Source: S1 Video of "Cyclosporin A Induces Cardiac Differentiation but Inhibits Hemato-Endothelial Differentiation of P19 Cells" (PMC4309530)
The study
The authors grow mouse P19 stem cells as floating aggregates (embryoid bodies) in non-adhesive dishes for 4 days with cyclosporin A (CsA), 1% DMSO, both or neither, then move them to 6-well plates without the drugs. They test how CsA affects which cell types form, including heart muscle cells.

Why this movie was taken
It is one of three movies, one per treatment (CsA alone, CsA plus DMSO, DMSO alone), used to look at live cultures at day 16 of differentiation. This one is the culture given 0.32 µM CsA alone during embryoid body formation, then cultured as attached cells for about 12 more days. Single panel, transmitted light on a Nikon inverted microscope with a digital camera; no fluorescent marker, so colours report nothing specific. No clock or scale bar is printed; frame interval and magnification are not stated.

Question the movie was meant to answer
Is there any spontaneous contractile movement in these cells at day 16, and if so where, over how large an area, and with what timing?

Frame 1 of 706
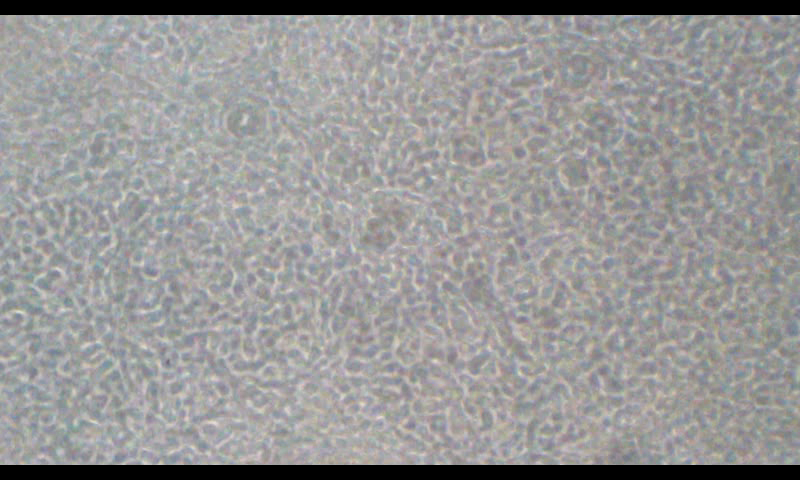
By day 16 the P19 cells have grown into a crowded, confluent and probably multilayered sheet: small, closely packed cell bodies with bright refractile borders fill the field. P19 cells are pluripotent mouse embryonal carcinoma cells, and aggregating them as embryoid bodies starts differentiation; in other work DMSO during this step favours mesoderm, including heart muscle. Here the aggregates received only CsA, which binds cyclophilin and inhibits calcineurin, limiting NFAT activation, and also acts on mitochondria. The test is whether that early exposure leaves working cardiomyocytes some 12 days after the drug was removed.

If it does, they should reveal themselves mechanically. Immature cardiomyocytes depolarise spontaneously, calcium rises and sarcomeres shorten; gap junctions spread the excitation so that neighbours beat as a unit and tug on passive cells around them. A rhythmic, local displacement that recoils each time would fit this, whereas drift would move the whole sheet together.

The sheet is not uniform: a few long, thin profiles run between the compact cells near the centre, beside darker, coarser patches that may be thicker cell clusters. Shape alone cannot identify these as muscle, since fibroblast-like cells also elongate, and one still frame cannot tell whether any cell is contracting.

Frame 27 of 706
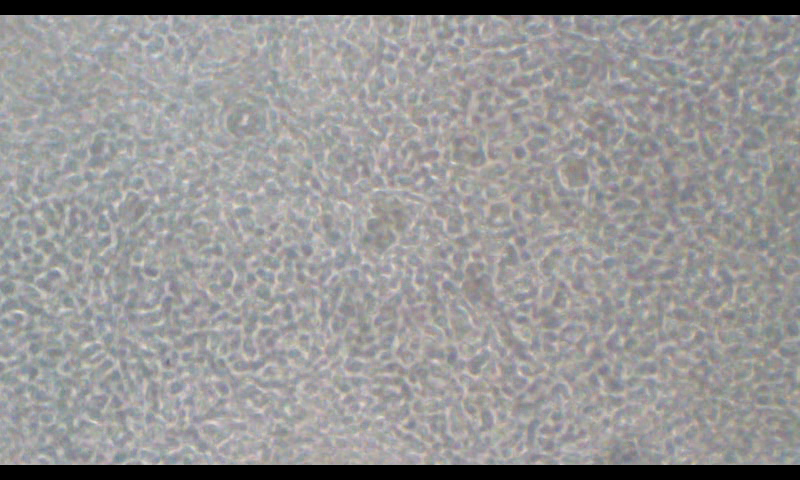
The upper coarse cluster near the centre contracts once, at about frame 11. The borders of the cells around it move inward together from all sides, by less than a tenth of a cell width, and recoil within about four frames. Before and after this pull the same borders sit in the same resting place, and the rest of the sheet does not join in, so neither stage movement nor a focus change explains it.

An inward pull from all sides places the force inside the cluster. It fits a small group of coupled muscle cells shortening together as calcium rises, with the attached neighbours stretched towards them and then helping them back to resting length. A single pull gives no rhythm, and it does not separate cardiac from skeletal muscle.

The lower coarse cluster, with the long, thin profiles running from it, shows no such pull. The large rounded profile shifts once, very slightly, near frame 7, which alone is too little to interpret. If the movie was recorded at ordinary video rate, which is not stated, the interval lasts about a second.

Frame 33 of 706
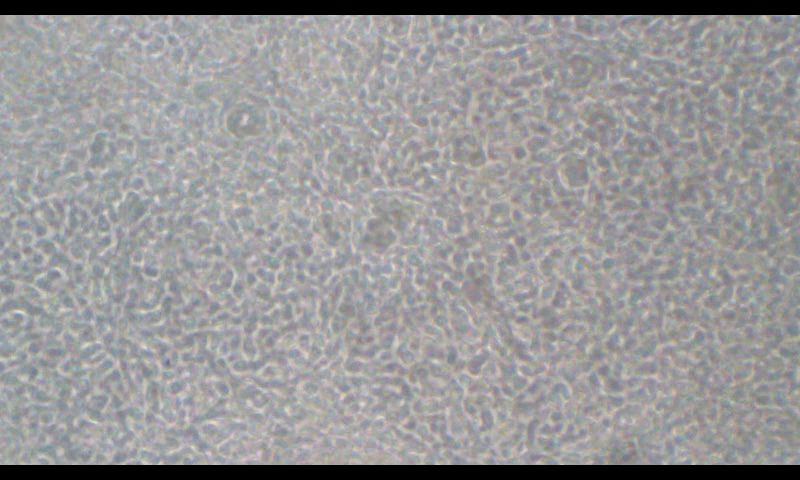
The upper coarse cluster contracts again, at about frame 31, and by the current frame it has recoiled most of the way. The neighbouring borders converge on the same centre as at frame 11, so the same cells have pulled twice, about 20 frames apart. Quick shortening followed by a slower return is what muscle would do as calcium rises sharply and is then pumped away, with stretched neighbours restoring resting length.

The repeat makes spontaneous contraction the best explanation for this cluster, because compression noise would not recreate an inward pull on one centre. At ordinary video rate, still an assumption, 20 frames would be about two thirds of a second, but two beats do not establish a rhythm. The lower coarse cluster, its long, thin profiles and the large rounded profile stay at rest, so excitation has not spread across the sheet.

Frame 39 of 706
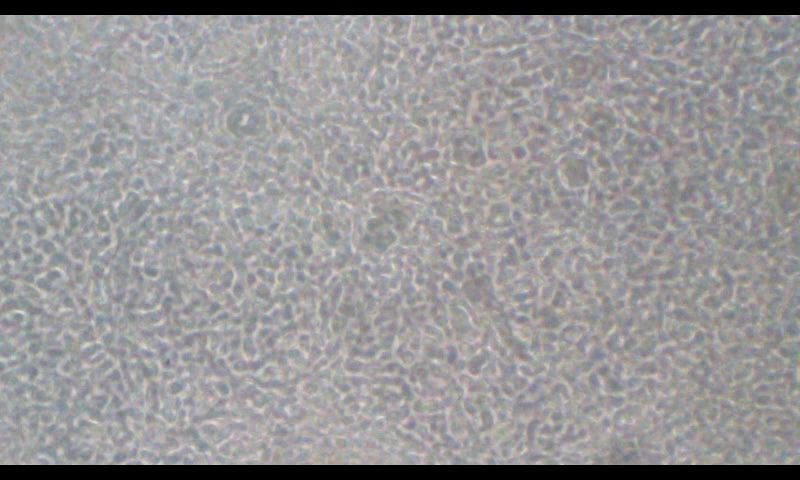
The upper coarse cluster is at rest between beats over these six frames. It finishes recoiling from the pull at frame 31 and the borders around it then hold their resting spacing, as expected once calcium has fallen and the sarcomeres are released. The spacing of its two earlier beats was about 20 frames, so a quiet spell this short says nothing against continued beating.

The lower coarse cluster stays in place too. The long, thin profiles running from it stand out slightly more from their neighbours by the end, but without any movement of their borders this is not evidence of contraction. The large rounded profile above them is also anchored.

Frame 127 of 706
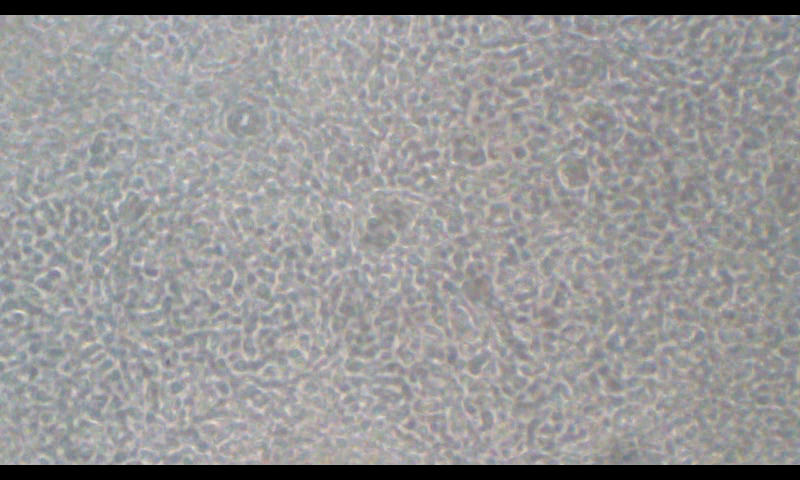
The upper coarse cluster keeps beating through these 88 frames, contracting at about frames 47, 65, 89 and 113. Each time the borders around it converge on the cluster and recoil within a few frames, and between pulls they return to the same place. The intervals, about 16, 18, 24 and 24 frames counting from the beat at frame 31, show a repeating but uneven rhythm. In other work, clusters of cardiomyocytes can also beat with variable intervals (PMC8178324).

The moving patch is about six or seven cell widths across, larger than the dark cluster itself. Probably a core of coupled muscle cells generates the force and passive neighbours are dragged towards it, with the strain dying away over the next few cells.

The lower cluster and its strand make no pull. Their changes in sharpness are within the ordinary variation of the image, so in this stretch the sheet has one active focus.

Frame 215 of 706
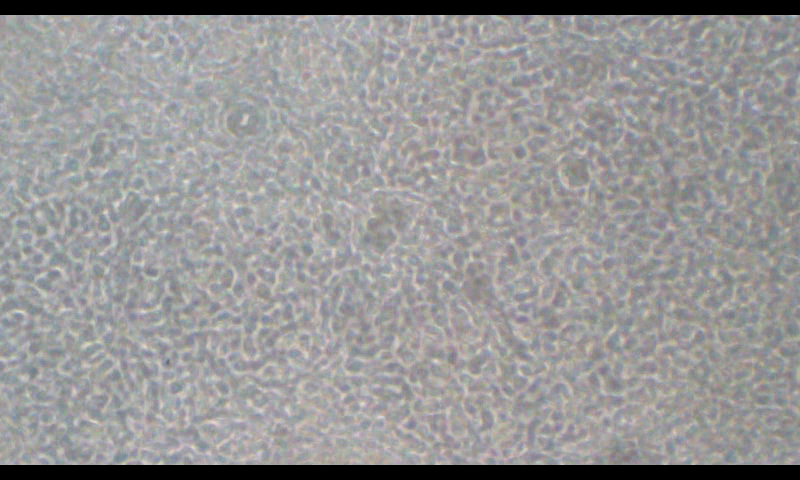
A second cluster joins in: the lower coarse cluster makes its first clear contraction at about frame 201. Its surrounding borders pull inward, the strand running from it is drawn slightly towards it, and all recoil within about four frames. It had stayed at rest until then, so these cells are either slower to fire or had been quiet.

The upper cluster meanwhile beats at about frames 137, 169, 185 and 205, with intervals from 16 to 32 frames, so its rhythm is uneven. Its last beat comes about four frames after the lower cluster's pull. That closeness could be chance or a conducted impulse, and one pair cannot tell. The upper cluster's many beats without a lower one show that excitation does not normally pass between them.

Each pull is centred on its own cluster, which fits two separate groups of coupled muscle cells in an otherwise passive sheet. Muscle type is not shown.

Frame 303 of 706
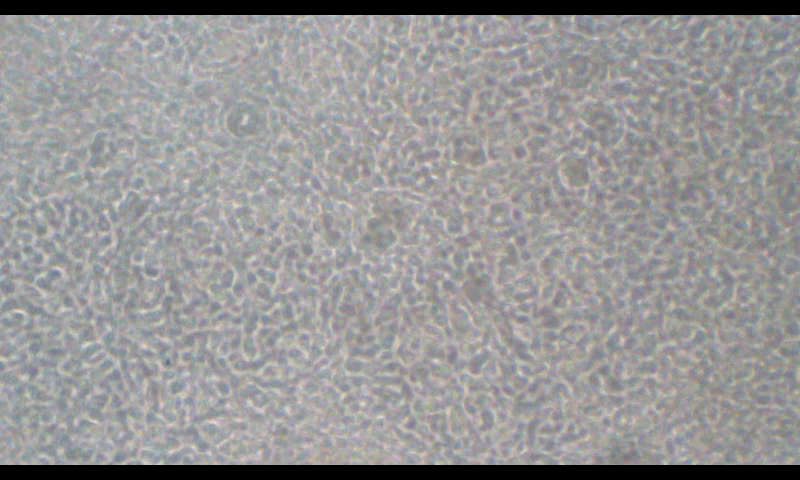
Two clusters now beat at different rates. The upper coarse cluster contracts at about frames 229, 251, 269 and 289, every 18 to 24 frames, while the lower one contracts only at about frames 245 and 299. The lower cluster's pulls fall between those of the upper one, so each group seems to have its own pacemaker activity, and the cells between them probably conduct poorly or not at all.

During the lower pull at frame 245 the strand is drawn slightly towards the cluster. It could be muscle shortening along its length or a passive cell being tugged; the movement alone does not decide. By the current frame the lower cluster has already recoiled from the pull at frame 299, so its present form is close to rest.

The return to one resting shape after each pull, in both places, fits calcium-driven shortening and relaxation. Spontaneous repetition favours cardiomyocytes, though muscle type is unproven.

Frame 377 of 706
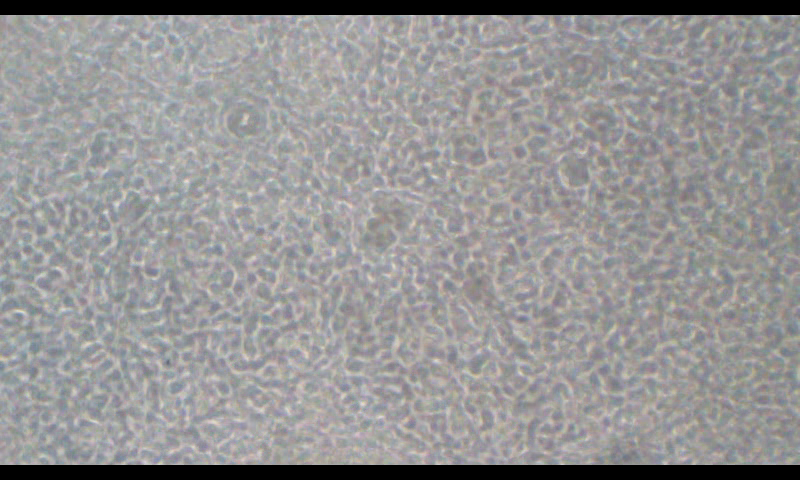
Both clusters continue to beat on separate schedules. The upper one contracts at about frames 309, 325, 347 and 371, close to its earlier pace. The lower one contracts at about frames 341 and 369, so its interval has shortened from about 54 frames to 42 and then 28. A pacemaker that fires unevenly, or a group that sometimes fails to reach threshold, could produce this change.

The lower pull at frame 341 is strong enough to follow outward: compact cells beside the cluster move inward, and the far part of the strand is drawn towards it. Attached neighbours then pull the patch back to rest within about four to six frames.

The large rounded profile also jerks slightly near frames 317 and 367, in the same direction both times, and returns within a few frames. It may be a third, weak contractile site, or a loosely held cell tugged by hidden muscle beneath it. It does not move with the lower cluster's pull at frame 341, so it is not simply being pulled by that group.

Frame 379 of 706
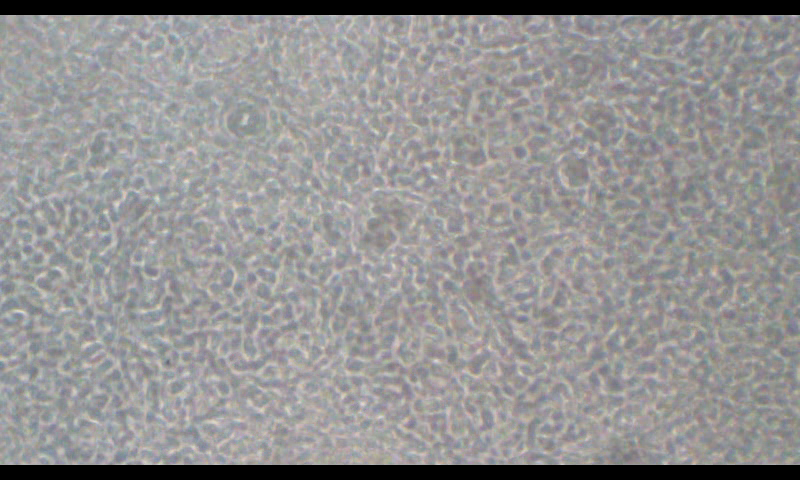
Both clusters rest over these two frames. The upper coarse cluster last pulled at about frame 371 and the lower one at about 369, and both have recoiled, so the surrounding borders keep their spacing. This is the quiet phase expected after calcium has been cleared and before the next spontaneous depolarisation.

The lower cluster and the cells beyond its strand look slightly darker because the whole field has dimmed, so this is not tension in the cells. The large rounded profile is also still. At ordinary video rate, still an assumption, the interval is less than a tenth of a second, shorter than the pause between beats here.

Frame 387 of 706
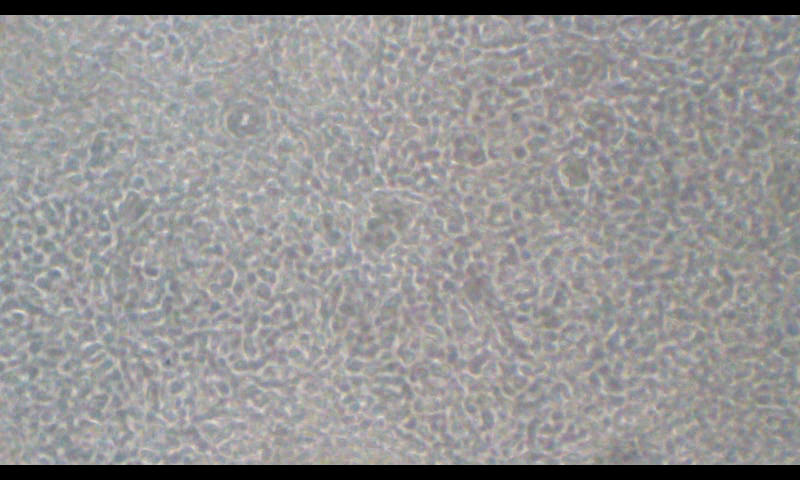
Both clusters are still in the pause between beats for nearly all of these eight frames. The borders around the upper coarse cluster hold their spacing. Around the lower one a very slight inward shift appears only in the current frame; it could be the first stage of a pull but is too small to count as one.

The whole field dims and then partly recovers during the interval, which accounts for the paler upper cluster and the fading strand. These contrast changes say nothing about tension. The large rounded profile stays anchored.

The upper cluster has now been quiet for about 16 frames and the lower for about 18. Pauses of that length have separated beats at these sites before, so the stillness fits resting, excitable muscle.

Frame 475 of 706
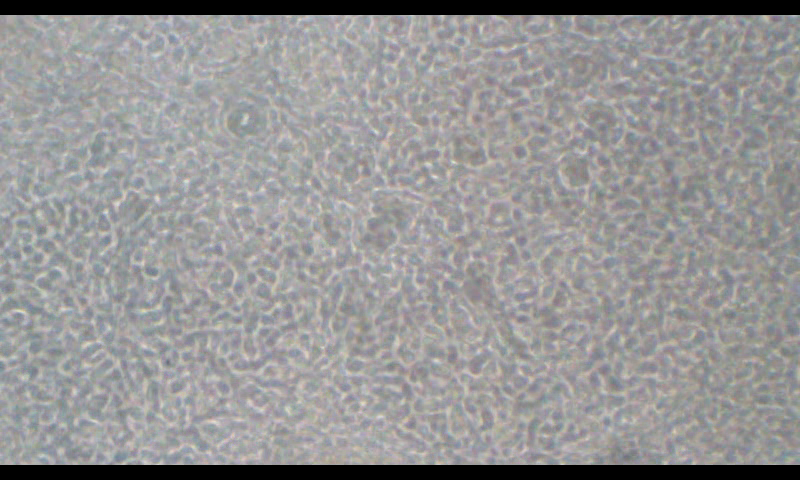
The two clusters contract almost together at about frame 389, then separate again. The upper coarse cluster goes on to beat at about frames 409, 431 and 459, while the lower one contracts at about 417 and 449. The offsets shift from near zero to about 8 and then 10 frames, as two independent pacemakers would drift in and out of phase. A conducted impulse should keep a fixed delay.

The lower group is now firing every 20 to 32 frames, close to the upper group's 20 to 28. In its stronger pulls the strand is again drawn towards the lower cluster and released, so the force reaches several cell widths along that direction. The upper cluster's pull at frame 389 is the weakest seen, though its briefest maximum may fall between the moments compared.

The large rounded profile jerks slightly near frames 421 and 445, the same way as before. Rhythmic pull and recoil support cardiomyocytes in the clusters, but cell identity is not shown here.

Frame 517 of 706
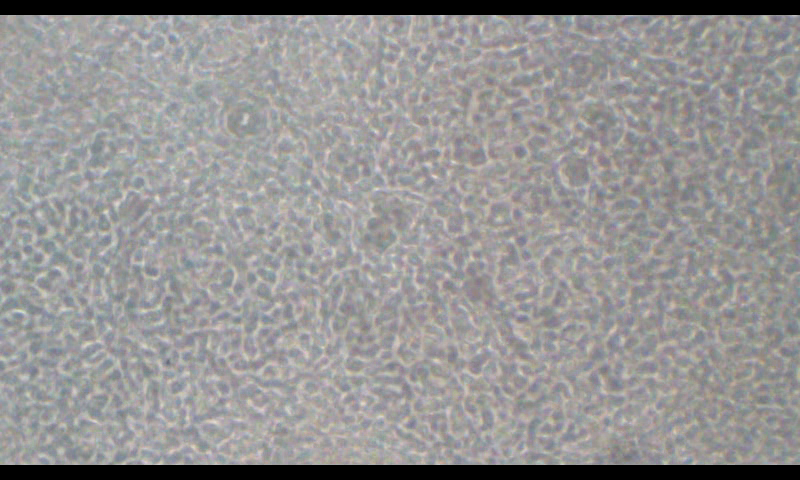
The upper coarse cluster beats at about frames 477 and 507, and the lower one once, at about 481. The lower cluster's pull comes about four frames after the upper one's, while earlier pairs had other delays and orders, so this still looks like chance overlap between two independently paced groups. The upper interval, about 30 frames, is longer than most earlier ones.

After frame 481 the lower cluster stays at rest. The strand running from it is fainter by the current frame, but its borders do not move, and a drop in brightness across the field explains the loss of contrast. It is not a contraction.

The large rounded profile also shifts slightly at frame 481, in its usual direction. This coincides with a refresh of the whole image, so that instance is uncertain; the lower cluster's pull had begun before the refresh.

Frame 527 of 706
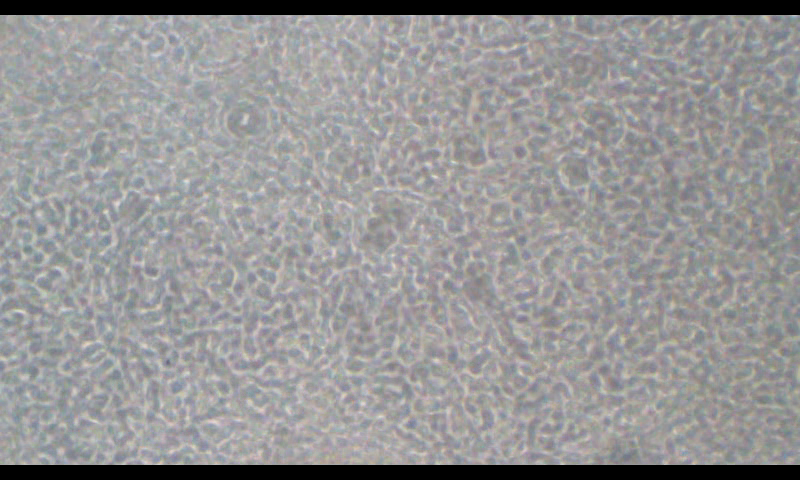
Neither cluster beats in these ten frames. The borders around the upper coarse cluster and around the lower one hold their resting spacing, so both groups are in the pause between contractions, the upper one for about 20 frames and the lower one for about 46. The strand and neighbouring outlines change in distinctness as the brightness of the field varies, without any movement of borders, so they do not show muscle relaxing after a pull.

The large rounded profile makes its clearest jerk so far in the current frame, in the same direction as its earlier ones. Both clusters are quiet, so neither can be pulling it. Contractile cells in or just under the profile are a reasonable guess, but the shift is only a few hundredths of a cell width and could also be a loosely attached cell moved by something out of view.

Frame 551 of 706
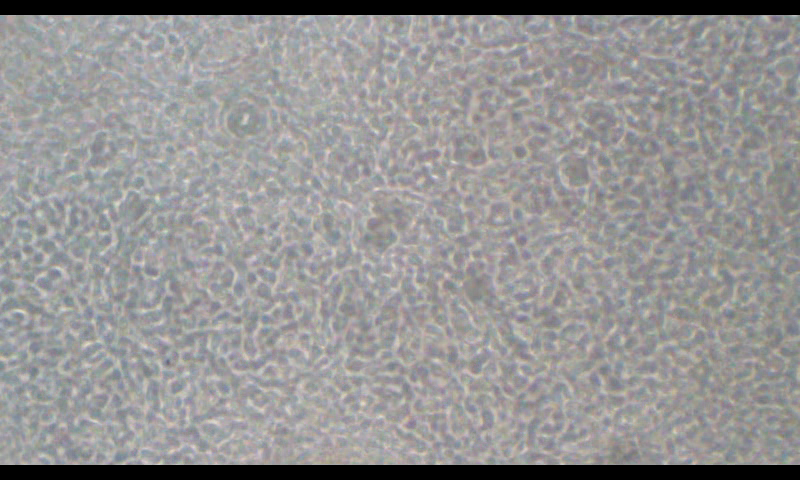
The upper coarse cluster beats once in this interval, at about frame 541. The neighbouring borders converge on it strongly and recoil within about four frames. The pause before this beat was about 34 frames, the longest yet at this site, so either the pacemaker cells have slowed for a moment or one very brief beat was missed between the moments compared. The strength of the pull is within its usual range, so the muscle has not weakened.

The lower cluster stays at rest. The strand running from it fades and sharpens again, but no border moves inward at those moments, so the fading is image variation and cannot be counted as beats. This group has now been quiet for about 70 frames, much longer than its recent 20 to 32 frame intervals. That suggests intermittent firing, as an immature or weakly coupled group might show, with no sign that the upper cluster's beat triggers it.

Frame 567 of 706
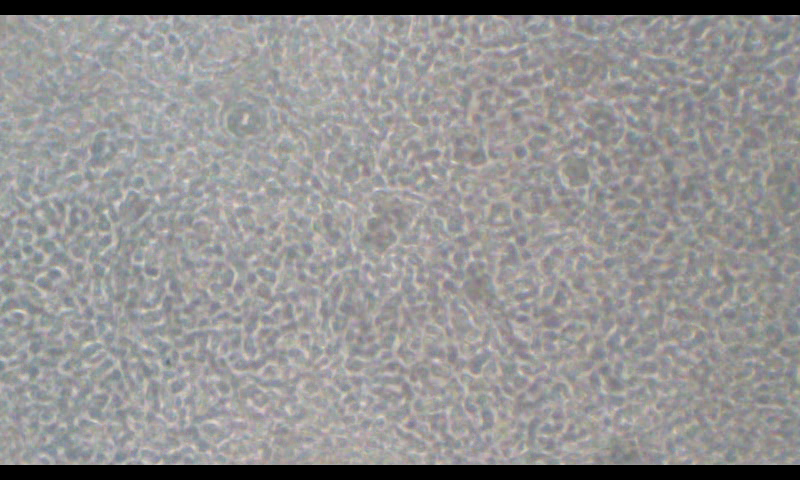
Both clusters rest throughout these 16 frames. The upper coarse cluster has not pulled since about frame 541, a pause of some 26 frames that is within the range seen at this site. The lower one has not pulled since about 481, and its strand only varies in sharpness while its borders stay where they were.

Resting muscle would look like this between depolarisations: calcium low, sarcomeres released and the attached neighbours at their resting spacing. The interval adds no beat, but it shows that the quiet position is stable, which is why the earlier inward pulls can be trusted as movement. The large rounded profile is also still.

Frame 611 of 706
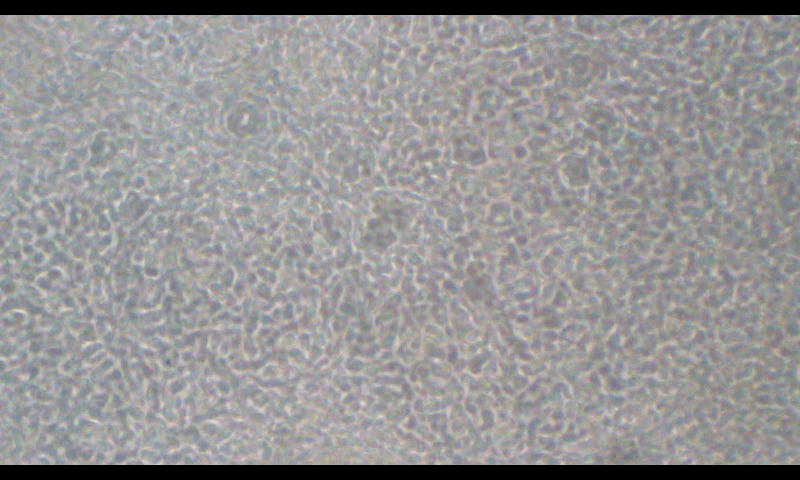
The upper coarse cluster resumes beating at about frames 569, 587 and 609, and the lower one contracts once, at about 571, after roughly 90 frames of rest. The lower pull follows the upper one by about two frames here, but the next two upper beats bring no response from it. Excitation therefore does not pass reliably between the groups, and the close pair could be chance.

The upper cluster's intervals, about 28, 18 and 22 frames, remain uneven. In the current frame it has just recoiled, and the borders around it are back in place.

The long pause at the lower cluster was not a permanent stop. A group whose pacemaker cells only sometimes reach threshold would behave in this way, as would one that is poorly coupled. The strand's changes in contrast away from frame 571 come without border movement and are not beats.

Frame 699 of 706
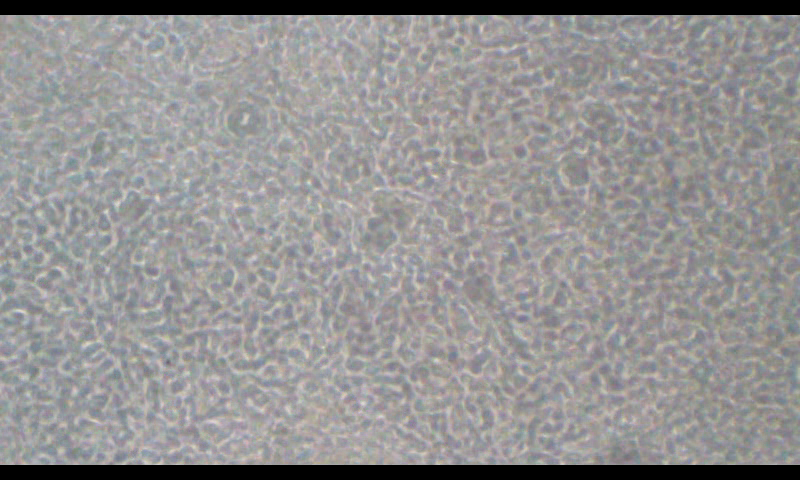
The upper coarse cluster beats at about frames 629, 657 and 677, with intervals of about 20, 28 and 20 frames, and its pull is as strong at the end as in the early beats. The lower cluster contracts once, at about 627, two frames before the upper one and some 56 frames after its own last beat. At about 571 the lower pull came just after the upper one instead, so the order is not fixed, as expected for two groups that set their own pace.

After frame 627 the lower cluster rests. By the current frame the whole field has dimmed a little, which makes its strand look fainter, but the borders around it have not moved inward and there is no contraction there.

Activity stays confined to the two clusters and the few cell widths around each. The long strand moves only when the lower cluster pulls, and the wider sheet stays passive, so conduction or muscle cells appear to end close to each focus.

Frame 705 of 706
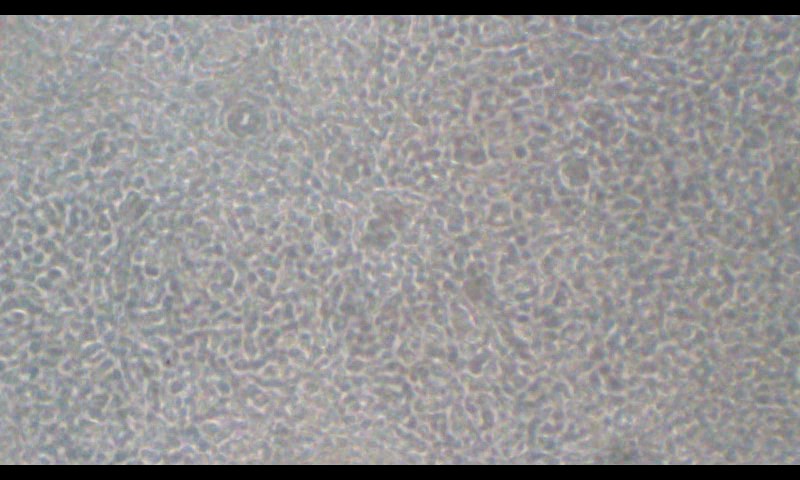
The upper coarse cluster is contracting in the current frame: its neighbours' borders have moved inward together since frame 703, about 28 frames after its previous beat. The lower cluster and its strand stay at rest, and small changes in their sharpness are not recoil.

Across the movie, these CsA-only cells contain two small spontaneously contractile groups in an otherwise still sheet. The upper one beats throughout, about 32 times, every 16 to 34 frames with a median of about 22. The lower one beats about 11 times, between frames 201 and 627, at intervals of 20 to 90 frames. The two keep no fixed order or delay, so each probably has its own pacemaker. The large rounded profile jerks weakly a few times and may be a third site.

At 30 frames per second, still an assumption, the upper group would beat about 1.4 times per second. Repeated spontaneous pull and recoil makes immature cardiomyocytes the likeliest source, but cardiac identity would need sarcomere or calcium evidence.

